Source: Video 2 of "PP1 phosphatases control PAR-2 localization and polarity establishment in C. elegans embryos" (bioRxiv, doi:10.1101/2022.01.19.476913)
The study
The authors ask what phosphatases do in the polarity of the one-cell C. elegans embryo, where the kinase PKC-3 is one of the anterior PAR polarity proteins. They combine a temperature-sensitive pkc-3 mutant with RNAi against GSP-2, a PP1 phosphatase catalytic subunit, and film the early divisions.

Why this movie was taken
It accompanies measurements of cell cycle timing in the two daughters of the one-cell embryo (P0), called AB (anterior) and P1 (posterior). Four embryos are shown side by side: top row wild type, bottom row pkc-3(ne4246); left column ctrl(RNAi), right column gsp-2(RNAi). Worms were kept at 24°C on feeding RNAi. Images are midplane DIC (transmitted light, no fluorescent marker), one frame every 10 s, from nuclear envelope breakdown in P0 to the four-cell stage. Each panel has its own clock, read as min:s, starting at 00:00. The examples were chosen for cell cycle times near their group mean. Anterior is left, posterior right; scale bar 5 µm.

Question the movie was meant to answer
How does the timing of division in AB and P1 compare across the four conditions?

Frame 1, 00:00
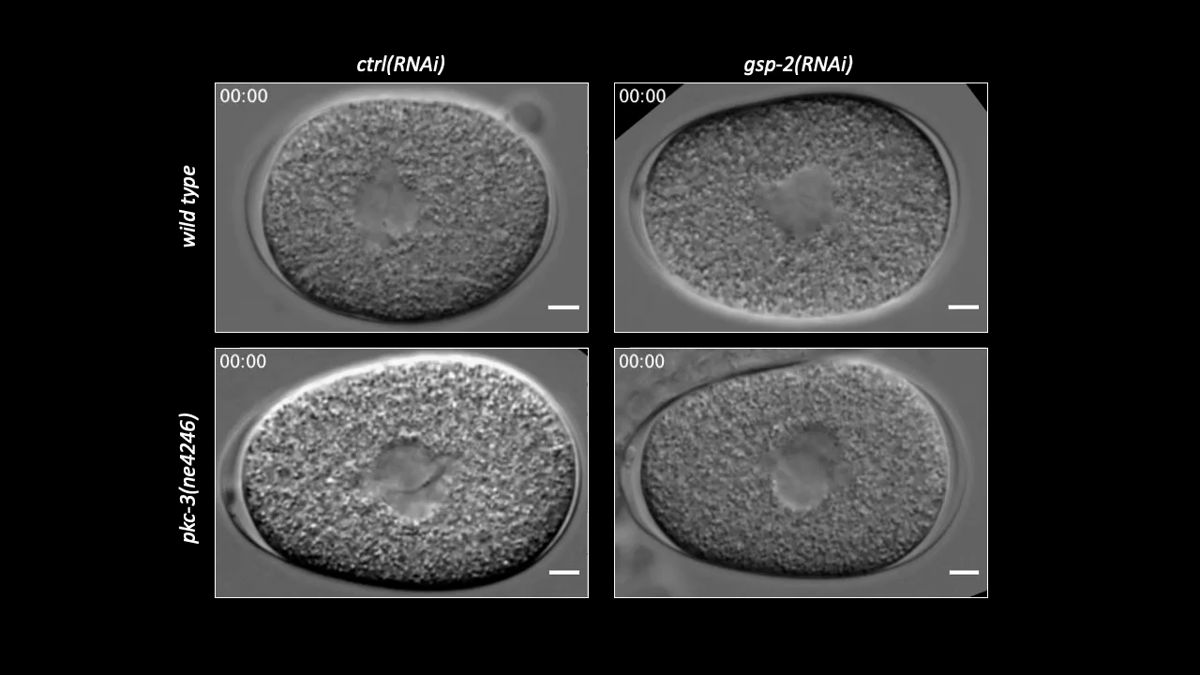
Each embryo is a single cell, P0, entering its first mitosis. Yolk granules and organelles fill the cytoplasm, and DIC shows the nuclear region as a smooth central area that excludes them. In both wild types and the pkc-3 control that area has lost its crisp round outline, consistent with nuclear envelope breakdown, the event that sets clock zero; in the double-depleted embryo it is still nearly round, so breakdown there has probably only just begun. In the pkc-3 control, an oblique line across it is probably the remaining envelope between the apposed egg and sperm pronuclei.

From other work, PKC-3 acts with PAR-3, PAR-6 and CDC-42 at the anterior cortex, phosphorylating PAR-2 to keep it posterior, where PAR-1 also acts. This polarity pulls the spindle toward the posterior, giving a larger AB and smaller P1. It also enriches mitotic activators such as PLK-1 in AB, while P1 is delayed further by a stronger replication checkpoint response, so AB normally divides about two minutes earlier (PMC7859328). Losing PKC-3 activity lets PAR-2 spread and tends to equalise daughter size and timing. If GSP-2 reverses PKC-3's phosphorylations, depleting it might let residual kinase in the mutant restore asymmetry.

Nothing yet separates the genotypes: the nuclear regions lie near mid-embryo, slightly anterior in the wild-type control, and the PAR proteins are unlabelled. Spindle placement and daughter timing will be the readouts.

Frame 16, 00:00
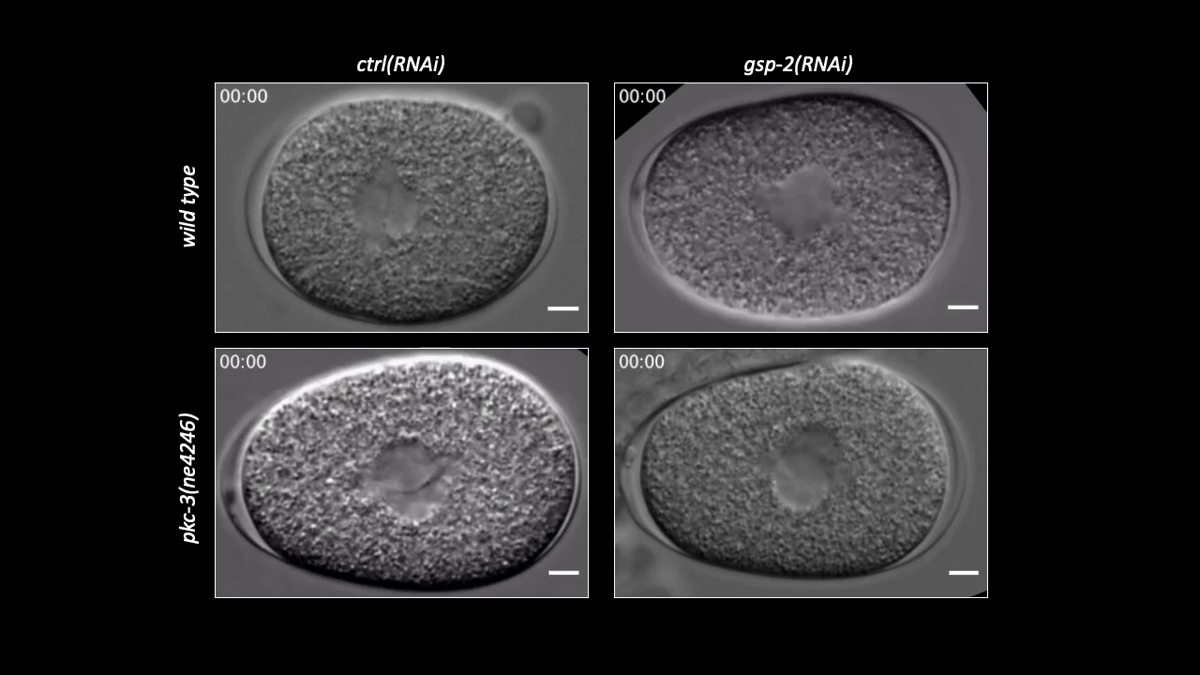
All four P0 embryos are still at nuclear envelope breakdown. Every clock remains at 00:00, and the yolk granules keep the same arrangement around each nuclear region. In living cytoplasm those granules would shift noticeably within 10 s, so this is the opening image being held, and the lack of movement says nothing about mitotic arrest or delay in any genotype.

The shared zero does matter for what follows. Because the embryos are aligned on the same P0 event, their clocks can be compared directly once they run. A difference in when AB and P1 enter mitosis within one embryo is the measure of asynchrony, and it should be kept apart from any overall slowing of both daughters, which gsp-2(RNAi) could also cause.

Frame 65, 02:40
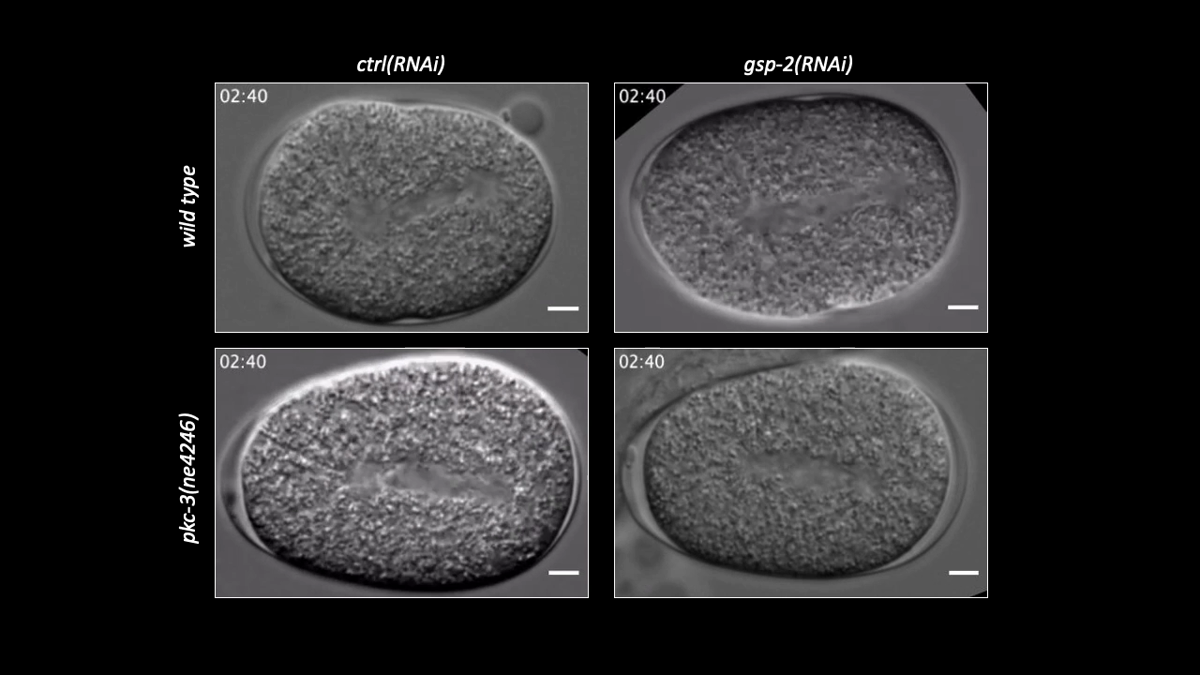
All four P0 embryos go from prometaphase to anaphase, and each compact nuclear region becomes a long, granule-free spindle. In the pkc-3 control, the line between the pronuclei swings toward the long axis by 00:50 and then breaks up, consistent with the spindle axis aligning late as the remaining envelope is lost. The wild-type control's spindle also starts out steeply oblique, at about 01:00, and turns onto the long axis by 01:50-02:00.

Spindle elongation is clear by about 02:10 in both wild-type embryos and becomes obvious in the mutants only by 02:40. The wild-type spindles move posteriorly and rock, their tilt reversing from one frame to the next from about 01:50. Known cortical dynein pulling, stronger at the posterior, would produce this displacement and rocking. The mutant spindles lie closer to the cell centre and rock less before 02:40, when both are slightly tilted. This fits weaker or more evenly shared pulling, though the pkc-3 control's still sits slightly posterior.

Only the wild-type cortices show early indentations, probably the start of furrowing. gsp-2(RNAi) has not blocked anaphase entry, and daughter timing is still to come.

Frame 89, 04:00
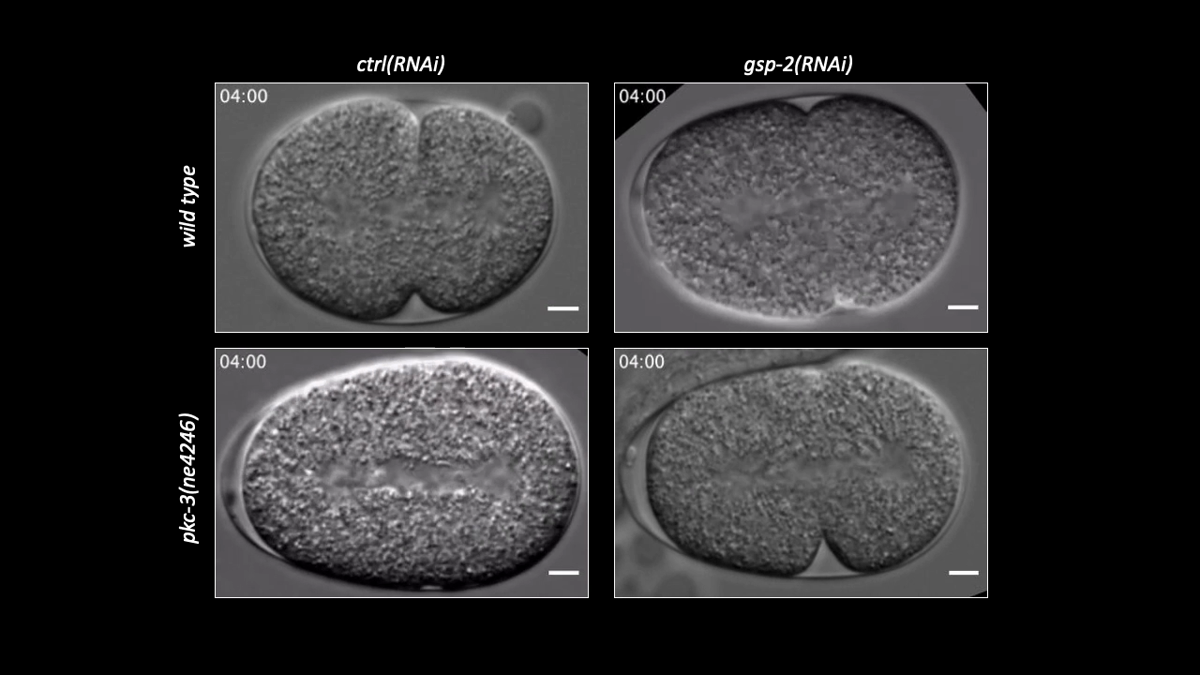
Cytokinesis has started in three embryos, while the pkc-3 control is still elongating its spindle. The wild-type control furrows first, cutting in from one side at 03:00 and from the other by 04:00. The gsp-2(RNAi) wild type folds inward on one side at 03:20-03:30, but that fold is shallower by 04:00 while the opposite notch remains. Its two indentations are offset along the axis, fitting a furrow set across a tilted spindle. The double-depleted embryo furrows mainly from one side after 03:30. Spindle signals position the RhoA-driven actomyosin ring, which often closes unevenly in this zygote.

Both mutant spindles now rock. The pkc-3 control's swings from one tilt at 02:50 to the opposite at 03:00 and back at 03:10, then levels; the double-depleted embryo's reverses its tilt between 02:40 and 02:50 and tilts again at 03:20-03:40. Cortical pulling therefore persists without full PKC-3 activity, probably more alike at both ends in the pkc-3 control because PAR-2 has spread.

Furrows lie just posterior of centre and do not yet separate genotypes. Later furrowing in the mutants concerns P0, not AB-P1 asynchrony.

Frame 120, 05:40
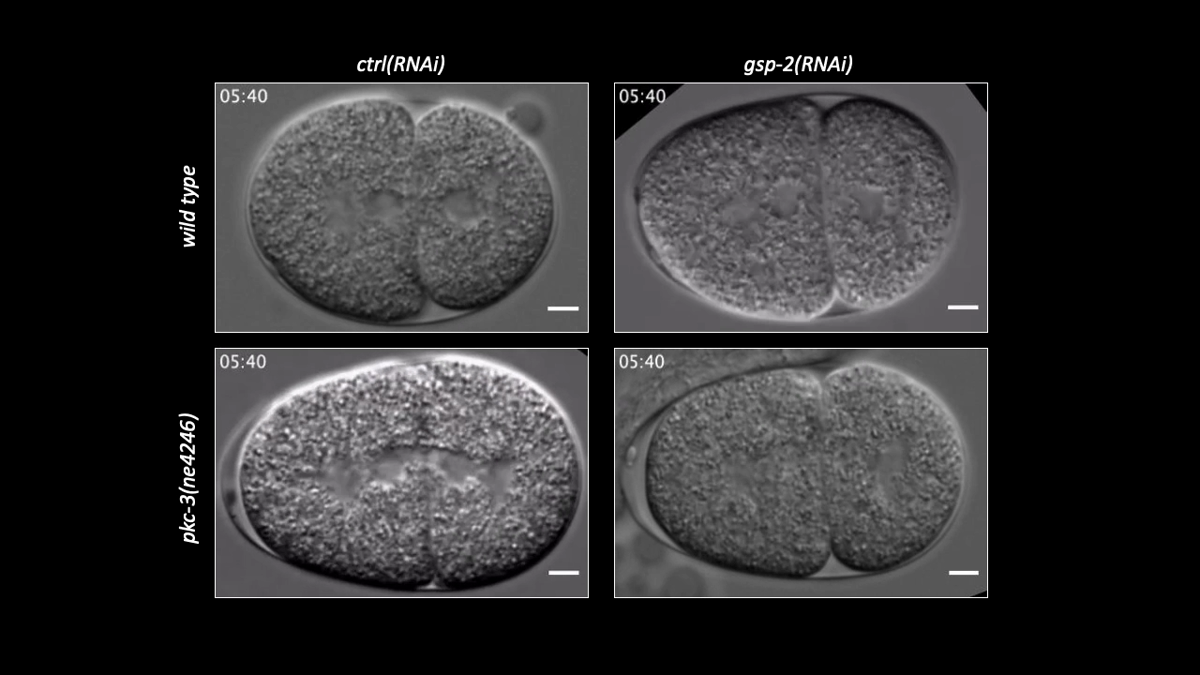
Both wild-type embryos leave P0 mitosis and re-form nuclei in AB and P1, while the pkc-3 control is still in telophase. A boundary crosses the wild-type control by 04:30, and the gsp-2(RNAi) wild type and the double-depleted embryo by about 04:50. Small granule-free nuclei appear beside the boundary in the wild-type control by 04:50 and are clear in both wild types by 05:40; the separate, rounded clearing anterior to each AB nucleus is probably its centrosome.

The two centrosomes behave differently in three of the embryos. In P1 of both wild types the clearing behind the nucleus thins into a narrow band across the long axis, and in the double-depleted embryo P1's clear zone stretches the same way, while AB's stays compact. In other work the posterior centrosome flattens in telophase under microtubule pulling while the anterior one stays round, a difference set by polarity cues (PMC13643532). The double-depleted embryo therefore already looks polarised.

The pkc-3 control furrows mainly from one side after 04:30. By 05:40 its spindle midzone still bridges the division plane and arches away from that side, probably pushed by the uneven ring; neither centrosomal clearing is stretched into a band.

AB is longer than P1 in every embryo, but both mutants taper anteriorly, so length overstates their AB volume. Neither daughter has entered mitosis, so asynchrony remains unmeasured.

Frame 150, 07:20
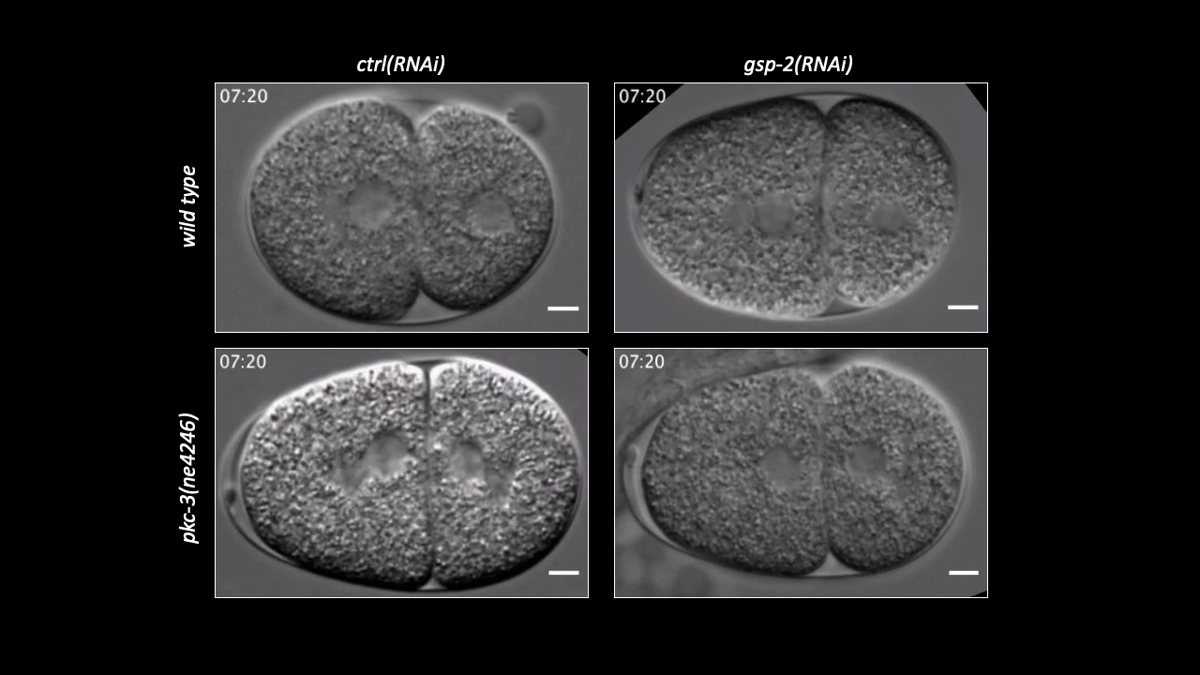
All eight daughter cells are now in interphase, and their nuclei are re-forming and swelling as the envelopes import protein. In early *C. elegans* embryos, S phase follows mitosis without a gap, so they are probably replicating DNA.

The wild-type control's nuclei grow and leave the division plane, AB's toward mid-cell and P1's posteriorly. In the gsp-2(RNAi) wild type they shift similarly. Microtubule forces on the attached centrosomes probably centre them.

The pkc-3 control catches up: a boundary cuts its midzone bridge by 06:10, then its nuclei round up beside the new membranes, with centrosomal clearings on their outer sides. The double-depleted embryo's nuclei become distinct only near 07:20, although focus may hide earlier ones. P1's clear zone lies posterior to its nucleus, supporting the centrosome reading.

Both mutants lag the wild types, but the two daughters within each re-form nuclei nearly together. No daughter has entered mitosis, so asynchrony should arise from how long each cell's interphase lasts.

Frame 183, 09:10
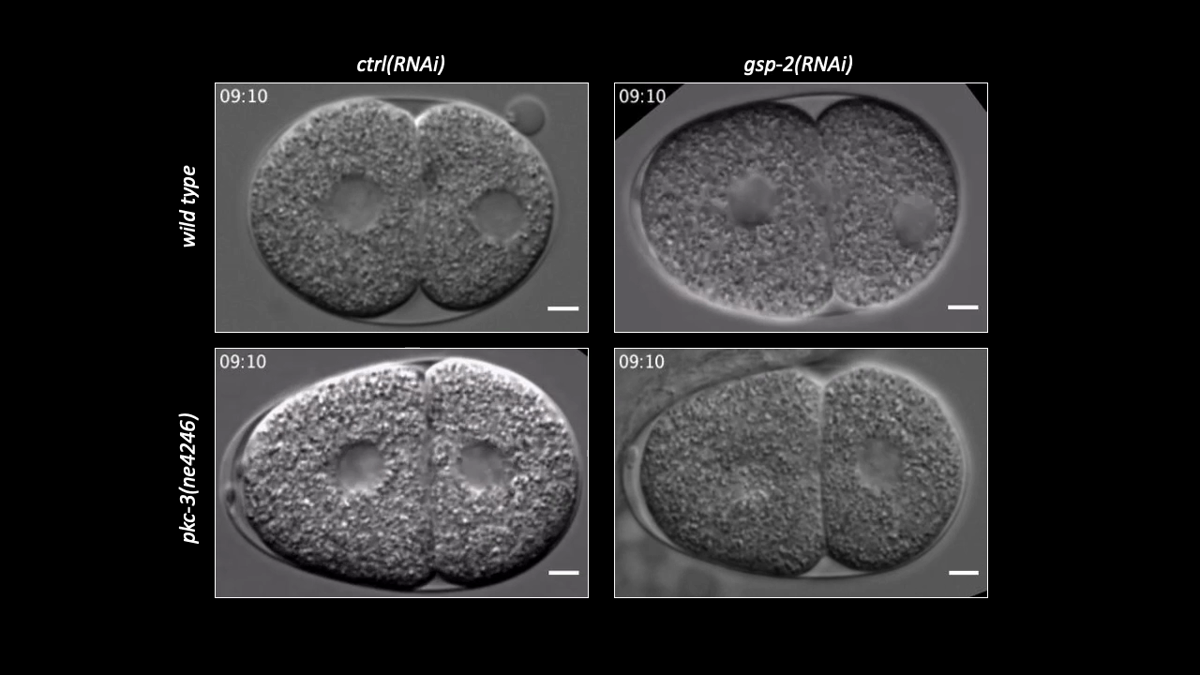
All the daughter nuclei that can be followed are still in interphase. They keep enlarging and rounding, which fits continued import and probably DNA replication. In both wild types and the pkc-3 control, the clearing on the outer side of each AB nucleus fills with granules by about 08:10-08:30. Centrosomes probably shed their mitotic pericentriolar material here, so the dense asters that excluded yolk shrink.

Nuclear position now differs with genotype. Wild-type P1 nuclei settle posterior of cell centre, closest to the cortex in gsp-2(RNAi), whereas mutant P1 nuclei stay near mid-cell or slightly anterior. Uneven cortical pulling on P1's centrosomes could explain this, though with one embryo each it is only suggestive.

In the double-depleted embryo, the AB nucleus blurs from 07:50 and leaves only a vague, granular patch. It has probably drifted out of focus: P1's nucleus remains distinct, no spindle appears, and mitosis this soon is unlikely. AB's timing there needs caution.

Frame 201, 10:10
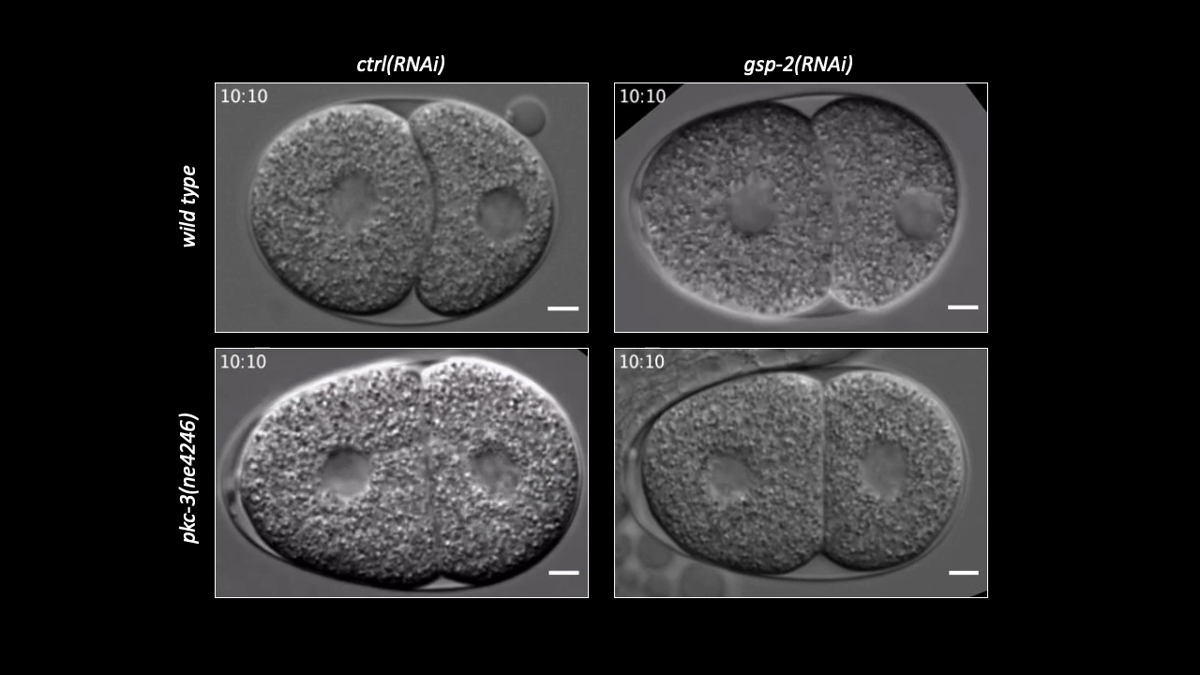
All eight daughters are still in interphase, and the main change is in the shape of AB in the wild-type control. From about 09:40 AB rounds and its boundary with P1 bows into P1, so cortical tension or pressure in AB probably now exceeds that in P1. Both nuclei keep a complete outline, with AB's the larger, so the bowing is not evidence that AB has entered mitosis. The gsp-2(RNAi) wild type shows a weaker bow from about 10:00 with both of its nuclei intact.

Nuclear growth continues elsewhere. In the gsp-2(RNAi) wild type P1's nucleus now lies almost against the posterior cortex. In the pkc-3 control both nuclei remain; the mottling in P1's comes and goes, so it is not evidence of condensing chromosomes.

In the double-depleted embryo AB's nucleus returns, distinct by 10:10. This confirms that it had drifted out of focus rather than entered mitosis. Neither mutant boundary bows noticeably.

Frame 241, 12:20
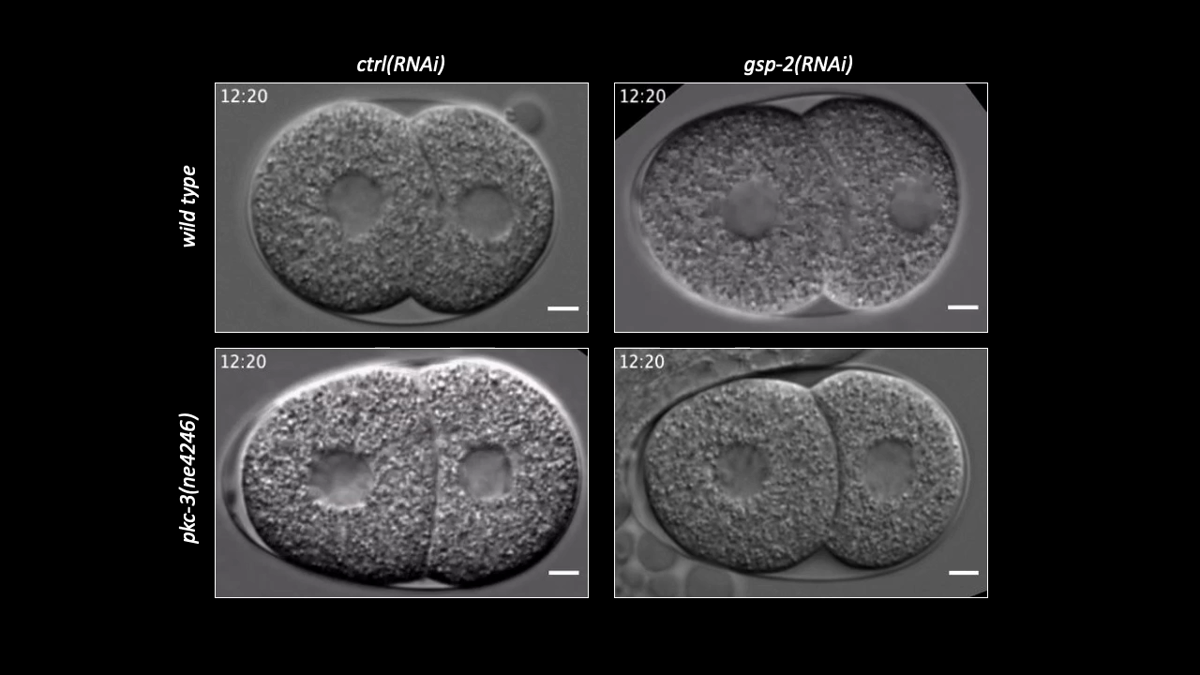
No envelope breakdown is visible in any daughter: all eight nuclei remain distinct at 12:20, so AB-P1 asynchrony is still unmeasured. In the wild-type control the cells now lie flatter together, with shallower notches between them, although AB's nucleus is still intact. Cortical tension and adhesion therefore seem to shift during interphase, independently of mitotic entry.

The double-depleted embryo now shows a similar change. From about 10:50 AB rounds and its membrane bulges into P1, though by itself this does not signal mitosis. Its nuclei are mottled, perhaps with condensing chromosomes.

P1's nucleus in the wild-type control moves back toward cell centre, mostly by 11:30, but moves only slightly in gsp-2(RNAi). Microtubule forces on its centrosomes, as before spindle alignment, probably drive this, although the centrosomes are not resolved. In the pkc-3 control, AB's nucleus enlarges and stretches along the long axis, perhaps drawn out by its centrosomes.

